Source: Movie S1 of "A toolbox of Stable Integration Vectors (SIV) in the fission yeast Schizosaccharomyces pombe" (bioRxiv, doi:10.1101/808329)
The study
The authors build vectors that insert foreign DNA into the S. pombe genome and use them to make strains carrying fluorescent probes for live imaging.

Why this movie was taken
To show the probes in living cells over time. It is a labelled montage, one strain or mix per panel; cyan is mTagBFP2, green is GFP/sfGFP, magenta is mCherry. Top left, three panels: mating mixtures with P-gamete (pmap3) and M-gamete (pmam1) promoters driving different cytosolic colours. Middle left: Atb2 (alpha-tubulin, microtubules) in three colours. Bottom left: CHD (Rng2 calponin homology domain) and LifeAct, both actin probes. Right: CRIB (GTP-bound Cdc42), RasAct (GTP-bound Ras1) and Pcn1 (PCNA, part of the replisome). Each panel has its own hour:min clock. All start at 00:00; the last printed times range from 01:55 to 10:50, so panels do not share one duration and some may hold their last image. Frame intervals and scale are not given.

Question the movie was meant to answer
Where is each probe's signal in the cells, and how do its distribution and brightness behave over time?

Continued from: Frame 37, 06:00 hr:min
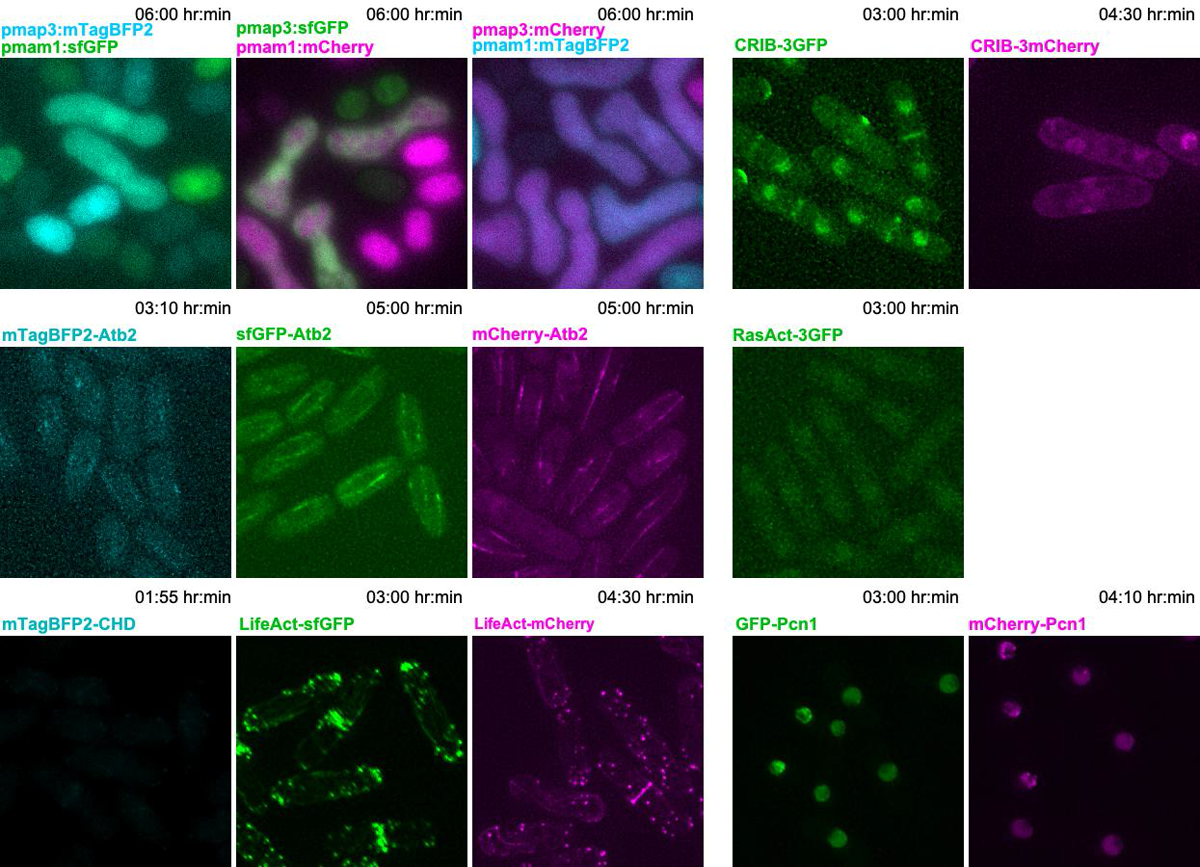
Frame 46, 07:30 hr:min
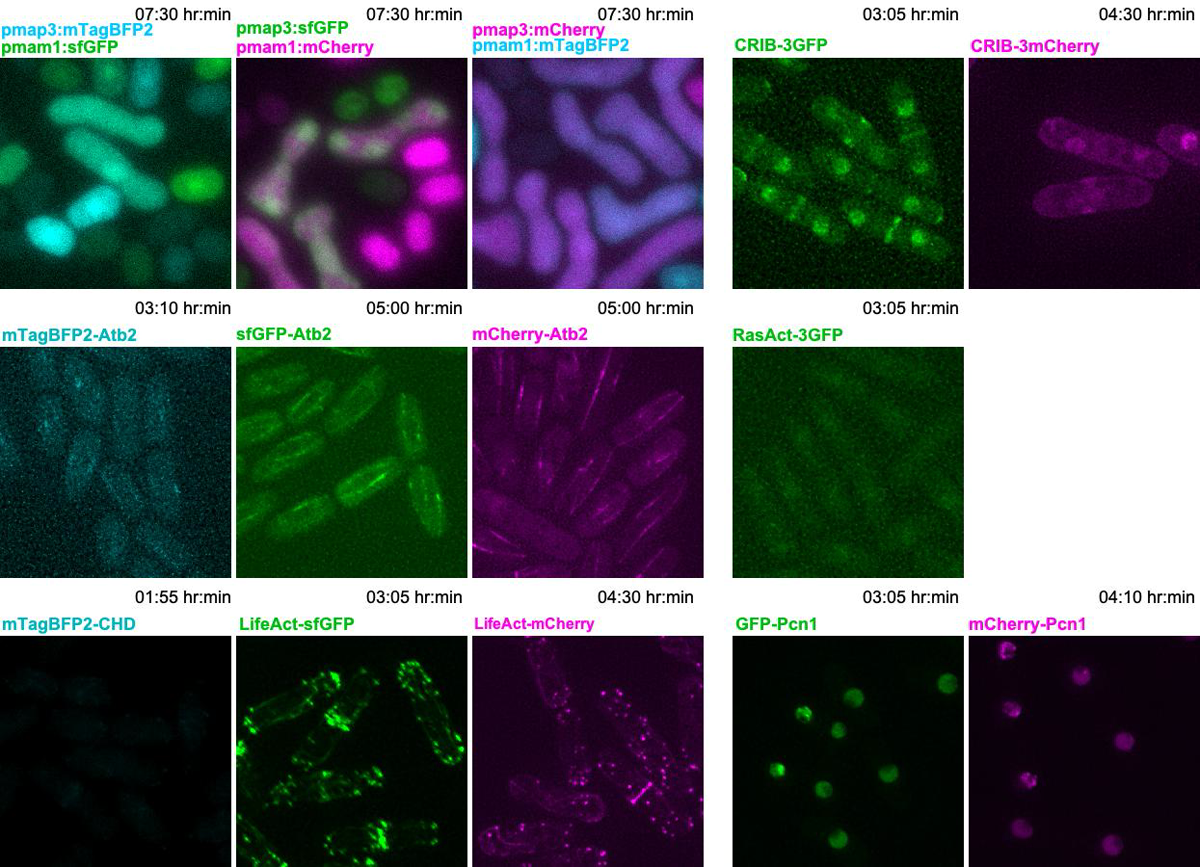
Fused pairs no longer grow visibly, and their contents reorganise in a way that fits meiosis. In the pmap3:sfGFP × pmam1:mCherry mixture each of the two upper zygotes carried one sfGFP-rich body near its middle, probably the diploid nucleus, since sfGFP also concentrates in a central spot in gametes. In the zygote that fused first, this body has become two, near opposite ends, by 06:20 and four by 07:10-07:20. The other, which fused about 70 minutes later, goes from one to two between 07:20 and 07:30. The older pmap3:mTagBFP2 × pmam1:sfGFP zygote also shows one body at 06:20 and two at 06:40, in both reporters. One body becoming two and then four, about an hour apart, matches meiosis I and II, which other work times about 50 minutes apart (PMC8061692). DNA is not labelled, but vacuoles would not be expected to double on this schedule.

The most recent zygote nears even mixing by about 06:30. Fusion has not stopped: at the margin of the mTagBFP2 × sfGFP mixture a cell loses mTagBFP2 as it gains sfGFP between 07:00 and 07:10. Several bright pmam1:mCherry cells stay unfused.

In vegetative cells only five minutes pass. A transverse CRIB-3GFP band becomes distinct in one cell while another fades, consistent with transient Cdc42 activity at division sites. Medial LifeAct-sfGFP patches persist, and GFP-Pcn1 is essentially unchanged. These panels, with RasAct, then hold at 03:05.

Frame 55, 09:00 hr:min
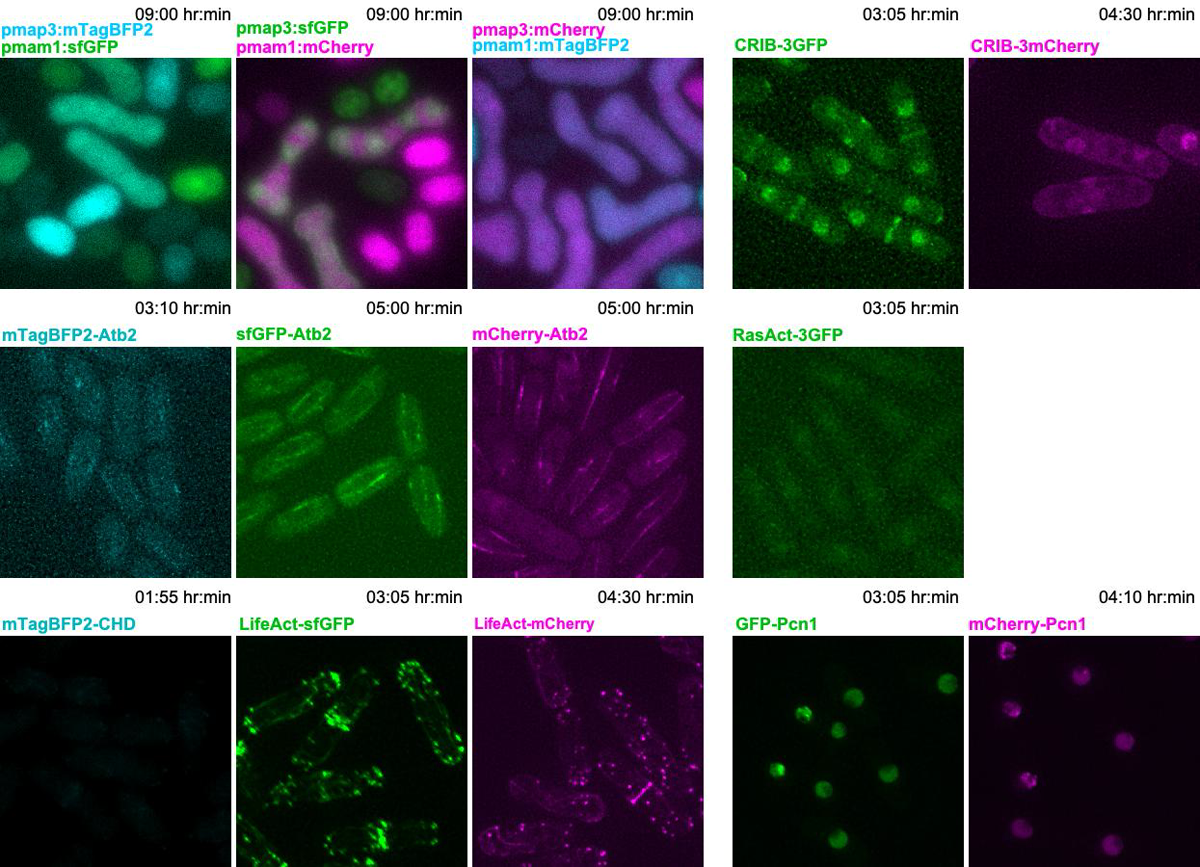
The second meiotic-looking division follows in the younger zygotes. In the pmap3:sfGFP × pmam1:mCherry mixture, the zygote that fused second holds two sfGFP-rich bodies at opposite ends until about 08:10; by 08:30 these have become four, as two pairs. The zygote that fused first keeps its four bodies in place. The gap between zygotes therefore equals the gap between their fusions, so the sequence probably runs on a clock started by fusion, as expected of meiosis I and II.

The pmap3:mTagBFP2 × pmam1:sfGFP zygotes do the same more faintly: the older shows about four bodies by 08:00-08:10, while the younger goes from one to two between 07:40 and 07:50 and loses this clear two-body pattern by 08:40. Both reporters gather in the same bodies there, so the blend stays even. Where sfGFP is paired with mCherry, which gathers there less, the bodies look sfGFP-rich and the cytoplasm between them mCherry-rich. Nuclei explain both mixtures better than vacuoles do. No distinct spore walls are visible.

pmap3:mCherry × pmam1:mTagBFP2 zygotes keep largely even blends. Several bright pmam1:mCherry cells and the adjacent pmap3:mTagBFP2 cells remain unfused and still brighten. The vegetative panels are held images and add no new biology.

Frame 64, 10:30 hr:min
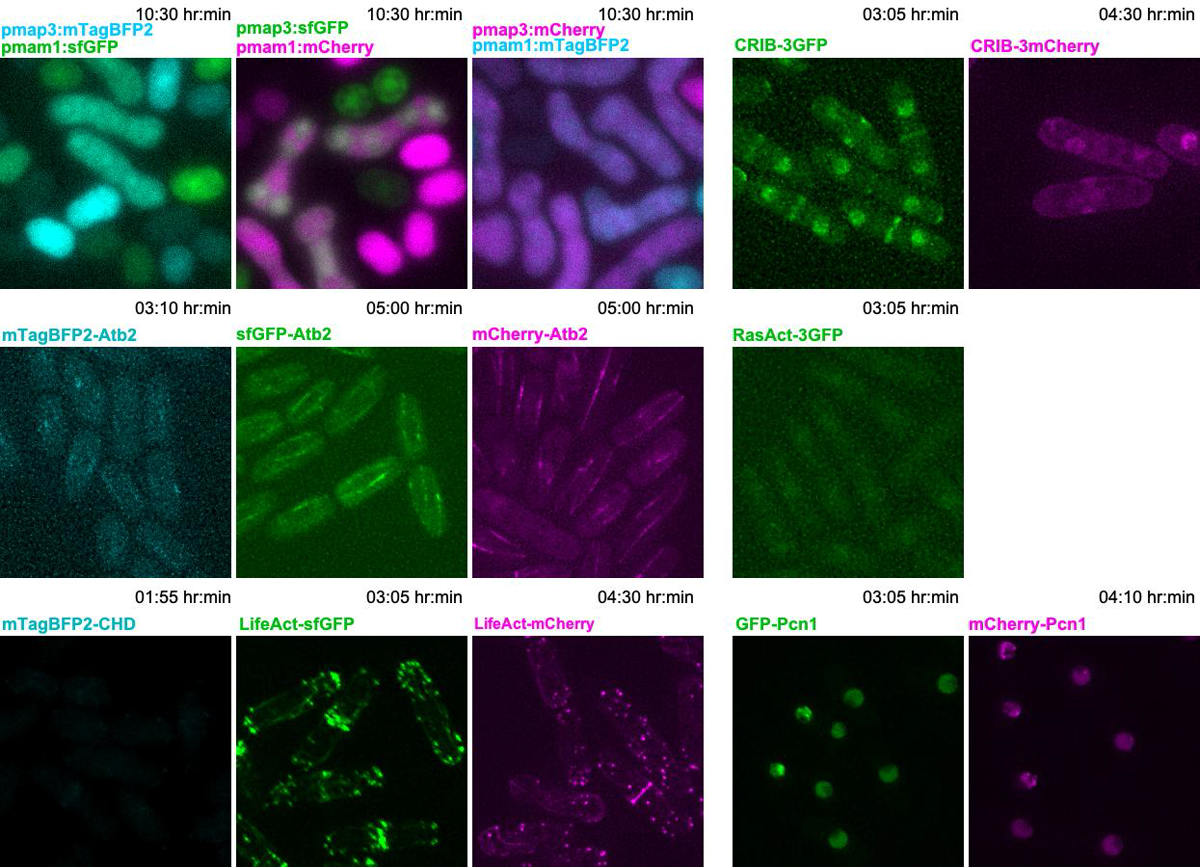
The zygotes of the pmap3:sfGFP × pmam1:mCherry mixture keep their four-part organisation. In the two upper zygotes the sfGFP-rich bodies become rounder and more discrete without increasing in number; the second zygote has a close pair at its broad end, clear by 09:40, and another toward the other end. Division that stops at four fits completed meiosis, with nuclei or young spores now settling. No refractile walls or clear asci are resolved, so sporulation remains a guess. In the zygote below, one sfGFP-rich body in the neck becomes distinct by 09:40 while the visible lobe turns mCherry-rich. It has not visibly split more than five hours after fusion at 05:10, slightly later than the older zygotes did, but part of it lies outside the view.

The mTagBFP2 × sfGFP zygotes keep several small bodies, weakened by focus changes around 09:50. pmap3:mCherry × pmam1:mTagBFP2 zygotes become mottled, chiefly in mCherry and most clearly from about 09:50, so they too reorganise; vacuoles, nuclei or forming spores could each cause this. Several bright gametes stay unfused, and the vegetative panels are still held.

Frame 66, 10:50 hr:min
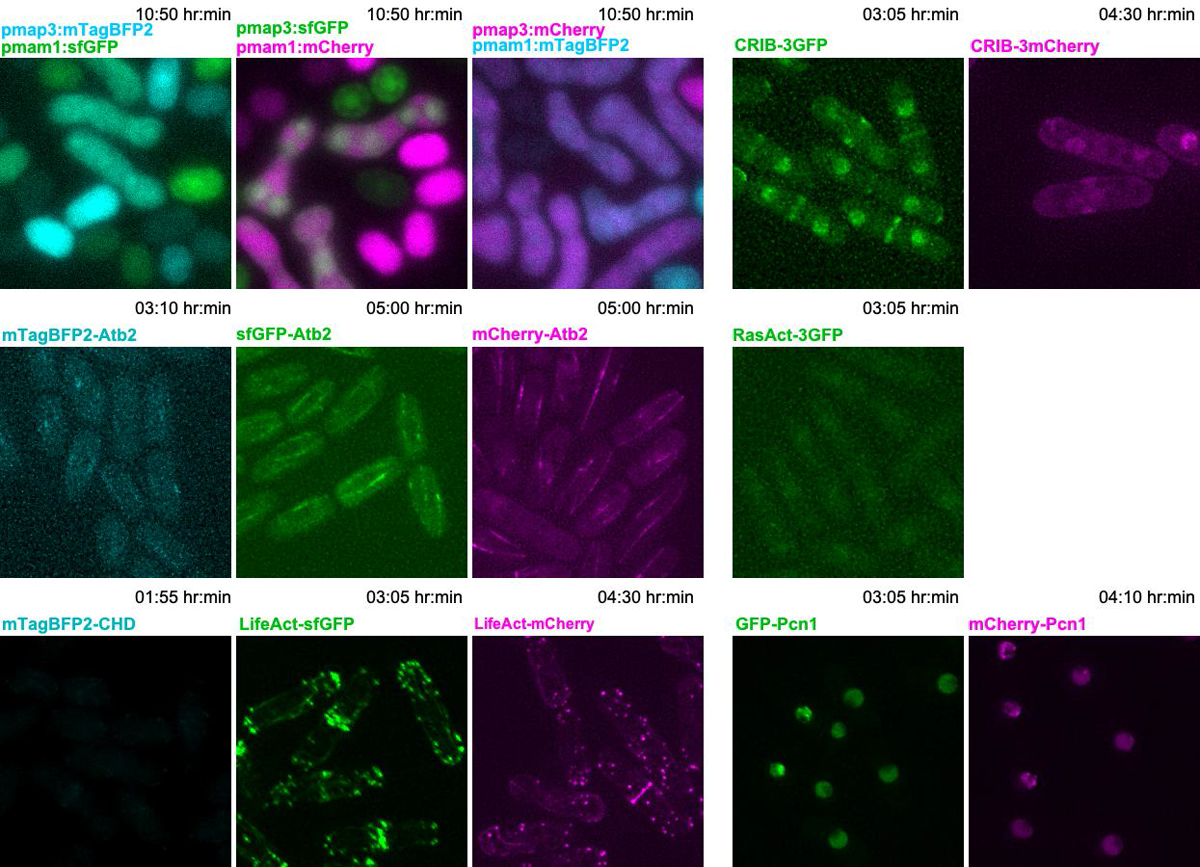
The zygotes hold their new internal organisation for the last 20 minutes, with no new fusion or growth evident. In the pmap3:sfGFP × pmam1:mCherry mixture, both upper zygotes keep four compact sfGFP-rich bodies: spread along the first, and in two pairs in the second, one of them close together at its broad end. The bodies have stayed in place for over two hours, which argues against flickering focus, and four is the number of nuclei that meiosis produces, each normally packaged into a spore. With the earlier steps from one to two to four, the meiotic reading is strong, although neither DNA nor spore walls are seen here. The zygote below still has an mCherry-rich lobe and a single sfGFP-rich body in its neck, so it is probably less advanced.

pmap3:mCherry × pmam1:mTagBFP2 zygotes keep their overall blend but are more mottled than before, consistent with continued internal reorganisation. One of them is richer in mTagBFP2 than its neighbours, suggesting that its parents expressed different amounts. Several bright gametes end unfused, and the vegetative panels remain held.

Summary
Fission yeast grows at tips marked by active Cdc42 and actin patches, then reuses both at the division site. At 00:00, CRIB capped poles, LifeAct crowded tips, Atb2 formed lengthwise bundles and Pcn1 filled nuclei. During division, Atb2 bundles gave way to spindles (00:40-01:00 with mTagBFP2), then medial arrays (01:10 with mTagBFP2, 02:00 and 02:50 with sfGFP). One CHD ring constricted by about 00:35 and others shortened. CRIB left the tips and gathered at cell middles from 02:10, forming bands between 02:15 and 03:05. Pcn1 foci appeared about 20 minutes after nuclear division in five sister pairs.

In mating mixtures, P and M cells first carried separate reporters. A projecting P cell fused at 01:20-01:30, its sfGFP falling as its partner's rose; further fusions followed, the last clear one at 07:00-07:10, and necks widened. In the first pmap3:sfGFP × pmam1:mCherry zygote two sfGFP-rich spots met at the neck by about 02:10 and became one. In two zygotes this single body became two, 4.6-5 hours after fusion, and then four about an hour later (06:20 and 07:10; 07:30 and 08:30). This is probably meiosis, seen because sfGFP concentrates in nuclei more than mCherry does.

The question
The movie answers clearly for location and partly for brightness. Gamete reporters fill cells of one type (00:00), then mix after fusion (02:10, 04:30). Atb2 marks bundles and spindles; LifeAct marks patches and medial bands; CHD marks patches and rings, best at 00:00. CRIB marks tips, nuclei and division sites (00:00, 03:05); Pcn1 is nuclear with transient foci (02:10). RasAct is the least clear: on its own clock, cortical enrichment appears by 00:15, lasts to about 00:55 and then weakens, on a diffuse and nuclear background.

CHD and RasAct fade strongly, probably through bleaching, whereas unfused gametes brighten (09:00, 10:50). No controls separate bleaching, focus and expression, and some gametes near display saturation, so intensity changes are not quantitative.

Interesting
1. Plain cytosolic reporters seem to time meiosis. sfGFP-rich bodies go from one to two to four, and two zygotes that fused about 70 minutes apart stay about 70 minutes apart. Two mTagBFP2 × sfGFP zygotes show the same one-to-two step, and other work puts about 50 minutes between the divisions (PMC8061692). I am fairly sure these are nuclei, but DNA is unlabelled. Test with a nuclear marker, and with mei4Δ zygotes, which arrest before sporulation (PMC7815208).

2. One LifeAct-mCherry ring stays at full width from 02:50 to 04:30, although cytokinesis normally takes about 41 minutes from spindle-pole separation to ring closure (PMC7661037). Light stress or the probe itself could stall it; cell-wall stress delays constriction in that work. I am sure of the persistence in this one cell, unsure of the cause. Test lower light doses, lower probe levels and a myosin marker.

3. Unfused gametes brighten: two adjacent pmap3:mTagBFP2 cells rise steadily from the start and approach display saturation by 09:00. Persistent pheromone signalling without a partner could sustain expression, or stable protein may accumulate. I am fairly sure of the rise, less of the cause. Test a destabilised reporter and pheromone-receptor mutants.

